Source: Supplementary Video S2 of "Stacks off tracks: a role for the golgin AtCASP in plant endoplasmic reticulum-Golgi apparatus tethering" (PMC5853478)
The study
The authors ask whether AtCASP, a coiled-coil protein anchored in cis-Golgi membranes, has a role at the interface between the endoplasmic reticulum (ER) and Golgi bodies. They compare stable Arabidopsis thaliana lines carrying a Golgi marker, full-length AtCASP or a truncated AtCASP, using live imaging and optical tweezers.

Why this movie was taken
It is one of the trapping experiments in the truncated line. Cotyledon leaf epidermal cells of a young seedling express GFP-HDEL (green, ER) and mRFP-AtCASP-ΔCC (magenta, Golgi bodies), which lacks the coiled-coil domains but keeps the transmembrane domain. For trapping on the confocal set-up, leaves were treated with latrunculin B to depolymerise actin and stop Golgi bodies moving by themselves. An infrared laser trap, not visible in the image, captures and moves Golgi material; the ER itself cannot be trapped. Single confocal view, 46 frames, printed clock 0.0 to 70.4 s (about 1.6 s per frame if evenly spaced). Scale bar 2 µm.

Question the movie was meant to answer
When a Golgi body in this line is moved with the trap, how do it and the nearby ER behave relative to each other?

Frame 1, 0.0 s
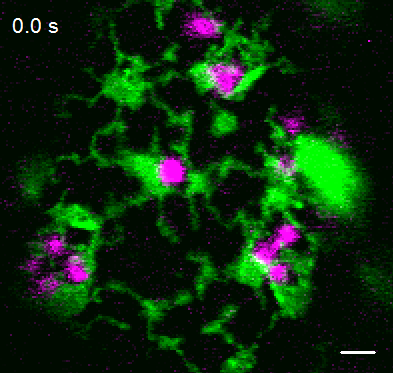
In this leaf epidermal cell, the ER forms a cortical network of tubules and small sheets, its lumen filled with GFP-HDEL. Golgi bodies, marked by mRFP-AtCASP-ΔCC in their membranes, lie against it. In plant cells generally, each Golgi body is a mobile stack that stays close to ER exit sites, exchanges cargo with the ER, and travels with it by actin-myosin activity. Earlier trapping work showed that a dragged Golgi body can pull an ER tubule behind it, which implies a physical tether. Full-length AtCASP, with its long coiled coils reaching out from the cis-Golgi, is a candidate component. The truncated protein keeps its membrane anchor but lacks that reach, and may compete with the native protein. Latrunculin B removes actin-driven movement, so the trap's pull can test the link.

At the start, one compact, roughly 1.5 µm Golgi body sits in the middle of the network, in a notch of a small ER sheet from which several tubules radiate. Others lie singly or in groups against ER sheets, a grouping that may reflect actin loss. The large, bright, spindle-like GFP-HDEL compartment is probably an ER body, common in Arabidopsis cotyledons. Closeness alone does not prove attachment at this resolution; only pulling can test it.

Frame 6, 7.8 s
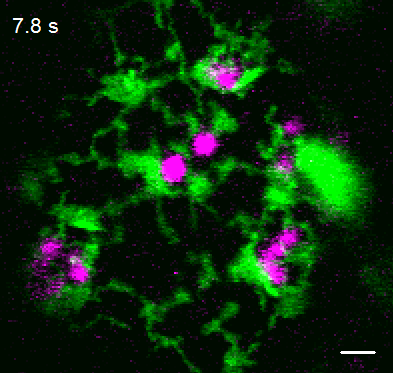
The trap has taken hold of a different Golgi body from the central one: the body at the upper edge of the network travels about 8 µm in 7.8 s, roughly 1 µm/s, and stops short of the central Golgi body. The central body and the other groups hardly move, as expected without actin-driven transport, so the pull is external.

ER comes with it at first. By 3.1–4.7 s a thin GFP-HDEL tubule has appeared along the path behind the Golgi body, and by 6.3 s it reaches the body itself, so some link probably still carries force despite the truncated AtCASP. Native protein or other tethers could supply it.

At 7.8 s, after the longest step, the visible tubule fades out about a micrometre behind the Golgi body. The link may have given way, or the tubule may be too thin or out of focus. Because ER already lies beside the body here, release is not yet established.

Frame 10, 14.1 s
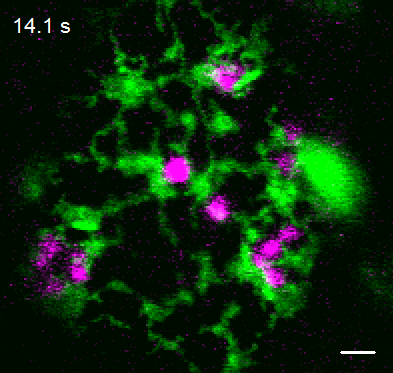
The ER is still following the trapped Golgi body, but with a gap, and then it stops. The trap pulls the body through the network, past the central body and across existing ER strands, about 4 µm in 6.3 s. At about 0.6 µm/s this is slower than before, and the steps are even. The central body stays within its ER notch, so the movement is still imposed on one stack.

The thin GFP-HDEL tubule seen earlier had not snapped back at 7.8 s. Its faint far end advances roughly 2 µm in the body's wake by 12.5 s, staying about a micrometre behind the body. Force may still pass between them through ER too thin to detect or a stretched tether, although a tubule extending by itself along the same path could look similar.

At 14.1 s the tubule runs into the ER beside the crossing point and stays there while the body moves on, so it has probably snagged on that ER or fused with it. The small sheets that the body passes largely keep their places, so brief contact alone does not make ER follow. Some ER still lies close to the body's trailing side, but no distinct tubule is being drawn out from it. Pulling into open cytoplasm would test any remaining link better.

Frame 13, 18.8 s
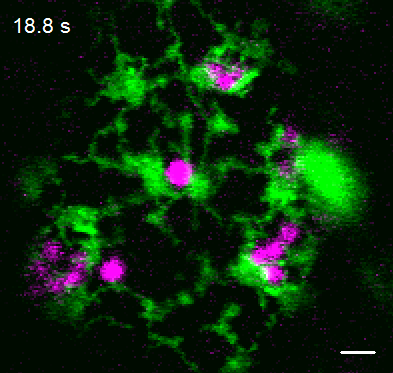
The trapped Golgi body now moves without visible ER attached to it, so its original link has at least stretched beyond detection and has probably failed. It is dragged about 7 µm in 4.7 s, fastest in the first step (about 2 µm/s), into the open cytoplasm below the central body. At 17.2 s it is surrounded by a gap in GFP-HDEL signal, with no trailing tubule, although equally thin ER strands are resolved nearby. Loss of the link is expected if AtCASP-ΔCC interferes with native tethering, but rapid pulling could also break an intact link.

On the way the body brushes a free ER tubule that has hung below the central sheet since the start. At 15.7 s its rim overlaps the tubule's tip, yet at 17.2 s the tip is still in its old place while the body has gone. By 18.8 s a small ER patch has appeared on this tubule, on the side facing the departed body but some 3 µm from it. That may be a delayed response to the contact or the ER's own reshaping; a neighbouring free tubule, which the body did not touch, stays unchanged.

By 18.8 s the body lies against another ER strand near the lower-left Golgi group, so closeness there need not mean reattachment.

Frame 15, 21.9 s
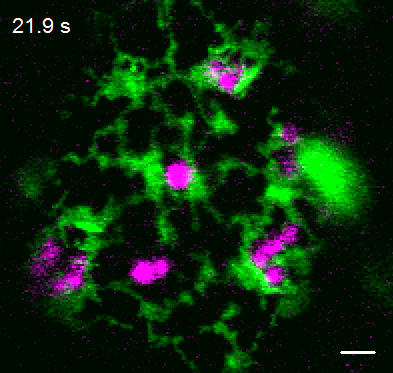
The ER now appears to mirror the trapped Golgi body across a gap. The trap pulls the body back into open cytoplasm, away from the lower-left group, about 2 µm in 3.1 s. The strand it had touched there stays in place with no GFP-HDEL tubule drawn out, so that contact was only proximity.

The free ER extension below the central sheet behaves differently. At 20.3 s a new branch points toward the body and ends somewhat under a micrometre from its rim. At 21.9 s, after the body has moved back beneath the central sheet, the extension has swung the same way by about 1.7 µm as a blunt tubule, again ending about 0.7 µm short. It had not moved before the body brushed its tip at 15.7 s, and the untouched free tubule beside it still does not. This selective swing suggests that some pull crosses the gap, through ER too thin to detect or a long, weak tether. Two positions are few, however, and microtubule-based or spontaneous ER remodelling, which can continue in latrunculin B (PMC5216105), is not excluded.

By 21.9 s the mRFP-AtCASP-ΔCC signal has become two-lobed, about 2.4 µm long and clearly larger in total. A second Golgi body or fragment in the trap is the likelier reason, since scan distortion would not readily give two lobes side by side; a stack turning is also possible. The central body stays in its notch.

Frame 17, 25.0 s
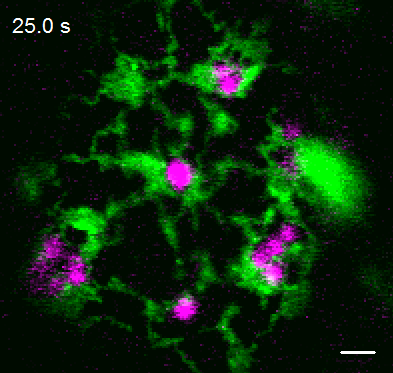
The ER keeps following the trapped Golgi body at a distance. The trap drags the body about 3 µm in 3.1 s, away from the central body, and the blunt ER tubule beneath the central sheet lengthens by roughly 1.5 µm and thins in nearly the same direction. Its tip lies just over half a micrometre from the body at 23.5 s. By 25.0 s its end is faint and beaded, about a micrometre short. Together with the swing seen before, the tubule has now matched the body's direction at each step while the neighbouring free tubule keeps its place. A very thin, undetected stretch of ER or a weakened tether probably transmits some pull, although an independently growing tubule is not ruled out.

GFP-HDEL also overlaps the body's trailing edge at 25.0 s, but a small ER patch already lay there before it arrived, so this is not proof of attachment. The link is better called weakened and stretched than lost.

The two-lobed mRFP-AtCASP-ΔCC signal becomes compact again, and by 25.0 s the trapped body is smaller and dimmer than before the second lobe appeared, while the central body is unchanged. The trap may have dropped part of its load, or the body may have moved out of focus or bleached; turning and recovery of the same stack alone would not explain the loss.

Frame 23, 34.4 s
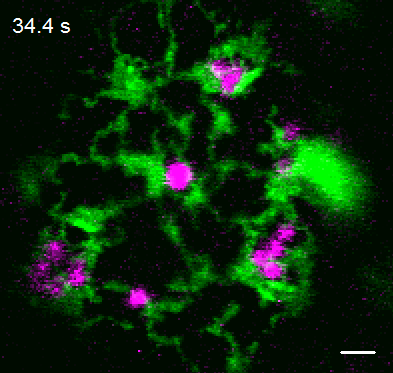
The ER follows the trapped Golgi body briefly, then the two part company. At 26.6 s the thin tubule beneath the central sheet becomes continuous and ends within about half a micrometre of the body, strengthening the earlier hint of following. As the body is pulled sideways, the tubule's lower part shifts the same way, but by 28.2–29.7 s it has merged with the ER patch near the lower-right group while the body moves on alone. A residual link may have carried the tubule there before failing, although independent growth could look similar.

The trap then reverses, dragging the body about 7 µm in 4.7 s toward the lower-left group. The new junction stays behind and no tubule is drawn from it. ER contacts at 28.2, 31.3 and 34.4 s involve strands already nearby, and the first two do not hold the body.

The joined tubule persists, so ER membranes probably fused; in Arabidopsis the GTPase RHD3 mediates such fusion. ER remodelling thus continues without the Golgi body, consistent with weakened, intermittent tethering.

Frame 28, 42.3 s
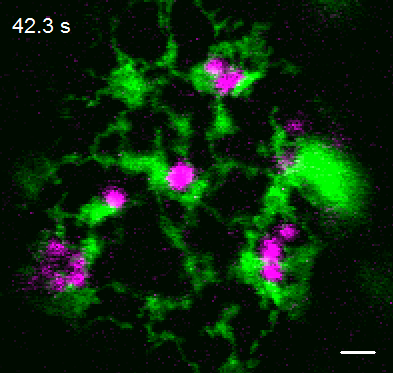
The trapped Golgi body again leaves ER behind, then meets a small ER sheet that may be starting to follow it. As the trap moves the body away from the lower ER strand, a faint GFP-HDEL wisp bridges the short gap at 36.0 s. By 37.6 s the body is in open cytoplasm with no visible tubule, and the strand has kept its place, so any link there was brief or weak.

At 40.7 s the body overlaps the sheet above the lower-left group. When it is pulled about 1 µm further by 42.3 s, the sheet stays against its trailing side, now more compact, drawn out toward the body and shifted that way by roughly half a micrometre. Unlike the earlier passing contacts, this could mean a new attachment that transmits force. However, the sheet was already changing shape on contact, so pushing or the ER's own remodelling could also explain it. Further pulling should tell these apart.

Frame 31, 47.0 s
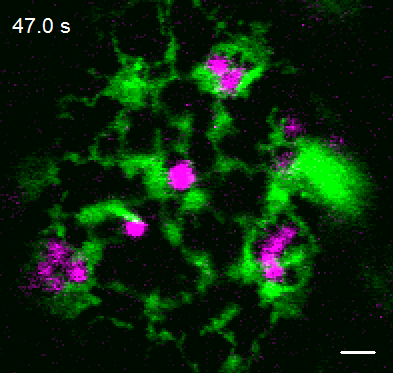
The trapped Golgi body is now pulling ER with it, so a force-bearing link has almost certainly formed, or re-formed, with the sheet it met above the lower-left group. The trap swings the body about 1.8 µm toward the central sheet's arm, back about 2.4 µm, then another 1.2 µm into open cytoplasm. The ER tip goes out with it, turns back with it and follows the last step, and by 47.0 s the sheet has become a curved tongue roughly 3 µm long, tapering to the Golgi body while its far end stays anchored. Pushing or spontaneous remodelling would hardly track a near-complete reversal and a further turn, which settles the doubt at 42.3 s.

At 43.8 s a gap of about 0.4 µm separates tip and body, perhaps bridged by ER too thin to detect, and the tip nevertheless stays with the body afterwards. A visible gap is therefore not proof that the link is lost. The central sheet's arm, touched at that moment, does not follow, so attachment is selective.

Tethering with AtCASP-ΔCC therefore looks unreliable rather than abolished; residual native AtCASP or other tethers could supply this link.

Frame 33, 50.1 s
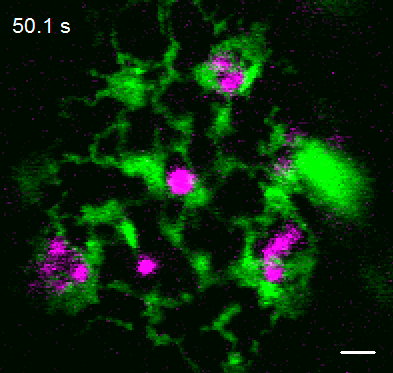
The newly formed link still pulls ER after the trapped Golgi body, but a faster pull now strains it or begins to break it. During the first 1.5 s, the trap moves the body only about 0.5 µm, and the ER tip stays against its trailing side and travels with it. The next step is about 1.7 µm, and the ER tongue swings round and stretches along the new path, which strengthens the case for force transmission.

By 50.1 s, however, the tongue tapers to a faint point about half a micrometre short of the body. An ER neck too thin to resolve may still bridge the gap, or the tether may just have failed before the tongue could recoil.

The tongue has also become uneven: a dense distal segment joins the anchored sheet through a narrower, dimmer stretch. Tension has probably redistributed membrane and lumenal GFP-HDEL along it. The sheet's far end holds its place, so the pull deforms this ER locally rather than moving the network.

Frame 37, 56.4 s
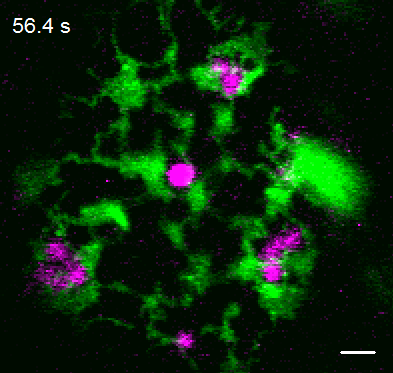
The link between the trapped Golgi body and the ER tongue has now failed, resolving the doubt at 50.1 s. By 51.7 s the tongue's tip has retreated about 1 µm toward its anchored sheet while the body moves on about 0.6 µm, opening a gap of over 2 µm. The tongue then stays short and hooked. Such quick recoil suggests it was under tension, which membrane tension in the stretched ER would supply, so the attachment bore force until it broke.

The trap speeds up only afterwards, from roughly 0.5 to 1.5 µm/s, so the fastest pulling did not cause this break, although the earlier jump may have strained the link. The body crosses the lower ER strand at 54.8 s without dragging it, and at 56.4 s touches a tubule that was already there.

AtCASP-ΔCC Golgi bodies can therefore still grip ER, but this grip lasted only seconds, consistent with weakened tethering. Without a control line here, normal tether strength remains unknown.

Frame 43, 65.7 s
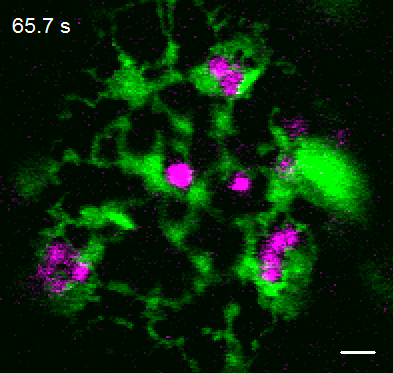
The trapped Golgi body crosses the network again without drawing out any lasting ER tubule, so the grip lost at 51.7 s has not been replaced by a comparable one. It is pulled about 10 µm in 9.3 s, and the tubule it touched at 56.4 s stays behind.

After the fastest step (over 2 µm/s), the body reaches the ER beside the lower-right group at 59.5 s. It then moves only about 0.8 µm by 61.1 s, and the neighbouring small ER patch seems to shift slightly the same way. A brief link could do this, but the patch does not follow through the next 1.5 µm, and ER remodelling looks equally plausible. The tubule that joined this patch to the ER above it at 26.6 s is still there, thinner at times, so that junction has outlasted the body's departure.

By 65.7 s the body lies near another pre-existing ER strand. The tip of the detached tongue stays near its anchored sheet and does not mirror the body's new path. Failure to pull ER even at the slower steps suggests that speed alone does not explain the poor attachment.

The trapped body now carries only about half of its starting mRFP-AtCASP-ΔCC signal and looks about 1 µm across, while the central body is unchanged. It may have lost membrane, moved partly out of focus or bleached in the trap. A smaller contact area could add to the poor attachment, so the body is not quite the same test object as at the start.

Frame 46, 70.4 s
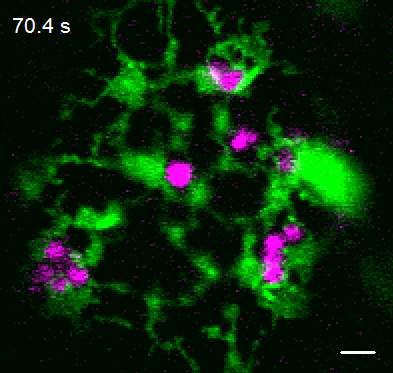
The trapped Golgi body ends the movie still moving largely independently of the ER. The trap draws it about 1.8 µm in 1.6 s past a small ER patch, then about 1 µm further toward the ER body. It reverses by roughly 0.7 µm by 70.4 s, and no GFP-HDEL tubule follows through the turn. The Golgi body finishes between ER strands that were already there, so their closeness does not show attachment. At 70.4 s a dimmer second lobe appears beside it and its total mRFP-AtCASP-ΔCC signal rises, so the trap may have gathered Golgi material from nearby; turning of the stack could also lengthen it.

The detached tongue meanwhile shortens by nearly another micrometre into a compact sheet, consistent with slow relaxation or ordinary ER remodelling. The central Golgi body keeps its place while its sheet changes shape.

Across the movie, the ER sometimes followed the body, often with a visible gap, and was repeatedly left behind. That fits AtCASP-ΔCC weakening, without abolishing, ER–Golgi tethering, probably by competing with native AtCASP. One trapped body cannot prove this; the control and full-length lines must provide the comparison.

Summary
In plant cells generally, Golgi bodies exchange cargo with the ER and stay close to it, probably through physical tethers. Here latrunculin B removed actin-driven transport, so untrapped Golgi bodies kept their places while one trapped body tested the link. A thin GFP-HDEL tubule followed it from about 3.1 s and touched it at 6.3 s. Its tip then trailed about a micrometre behind until 12.5 s and stayed at other ER from 14.1 s. By 17.2 s the body moved through open cytoplasm without visible ER. It had brushed a free tubule at 15.7 s; from 20.3 to 26.6 s that tubule's tip swung and lengthened with the body across a gap of roughly 0.5–1 µm, then joined other ER as the body left. After contact at 40.7 s, a small sheet tracked the body's turns and stretched into a tongue by 50.1 s, but had recoiled by 51.7 s. From then to 70.4 s no lasting tubule was drawn out. The trapped body's mRFP signal roughly halved by then.

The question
The movie answers this for one body. Body and ER are no longer joined reliably: the ER follows at times, often mirroring the body with a gap between them (7.8–12.5 s, 20.3–26.6 s), once pulled in close contact (42.3–48.5 s), and is otherwise left behind (17.2 s, 37.6 s, after 51.7 s). Contact at 18.8 s and 34.4 s did not make the ER follow, so closeness is not attachment. The recoil at 51.7 s is the best evidence that a force-bearing link broke. In the paper's companion recording with a plain Golgi marker, the tubule tip stays at the trapped body throughout about 15 s of pulling, so the gaps here look abnormal. This fits AtCASP-ΔCC weakening tethering without abolishing it, as a commentary on the study concludes (PMC5853868). This movie alone cannot show the cause: it follows one shrinking or dimming body, pulling speed varied, and very thin tubules could escape detection.

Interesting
First, ER can mirror the Golgi body without visibly touching it. The tubule below the central sheet was still until the body brushed it, then followed over several steps, while an untouched tubule beside it did not move. That argues against general cytoplasmic drag and for unseen thin ER or a long, weak tether. I am fairly confident of the mirroring, not of the mechanism. A membrane marker and faster, more sensitive imaging would test it.

Second, the Golgi body seems to gain a new link during trapping (40.7–47.0 s), although most contacts fail, and the tongue later retreats about 1 µm within one frame. Competent tethers may occupy only certain ER sites or one face of the stack. The pulling and recoil are clear, the selectivity tentative. Repeated touches at controlled speed, with an ER exit-site marker, would test it.

Third, the tubule that joined other ER at 26.6 s remained joined to the end, although the body had left. The trap's pull probably brought the membranes together and RHD3 may have fused them; microtubule-based ER extension, which persists in latrunculin B (PMC5216105), could also contribute. The junction is likely real, the mechanism a guess. Oryzalin and rhd3 mutants could separate these.

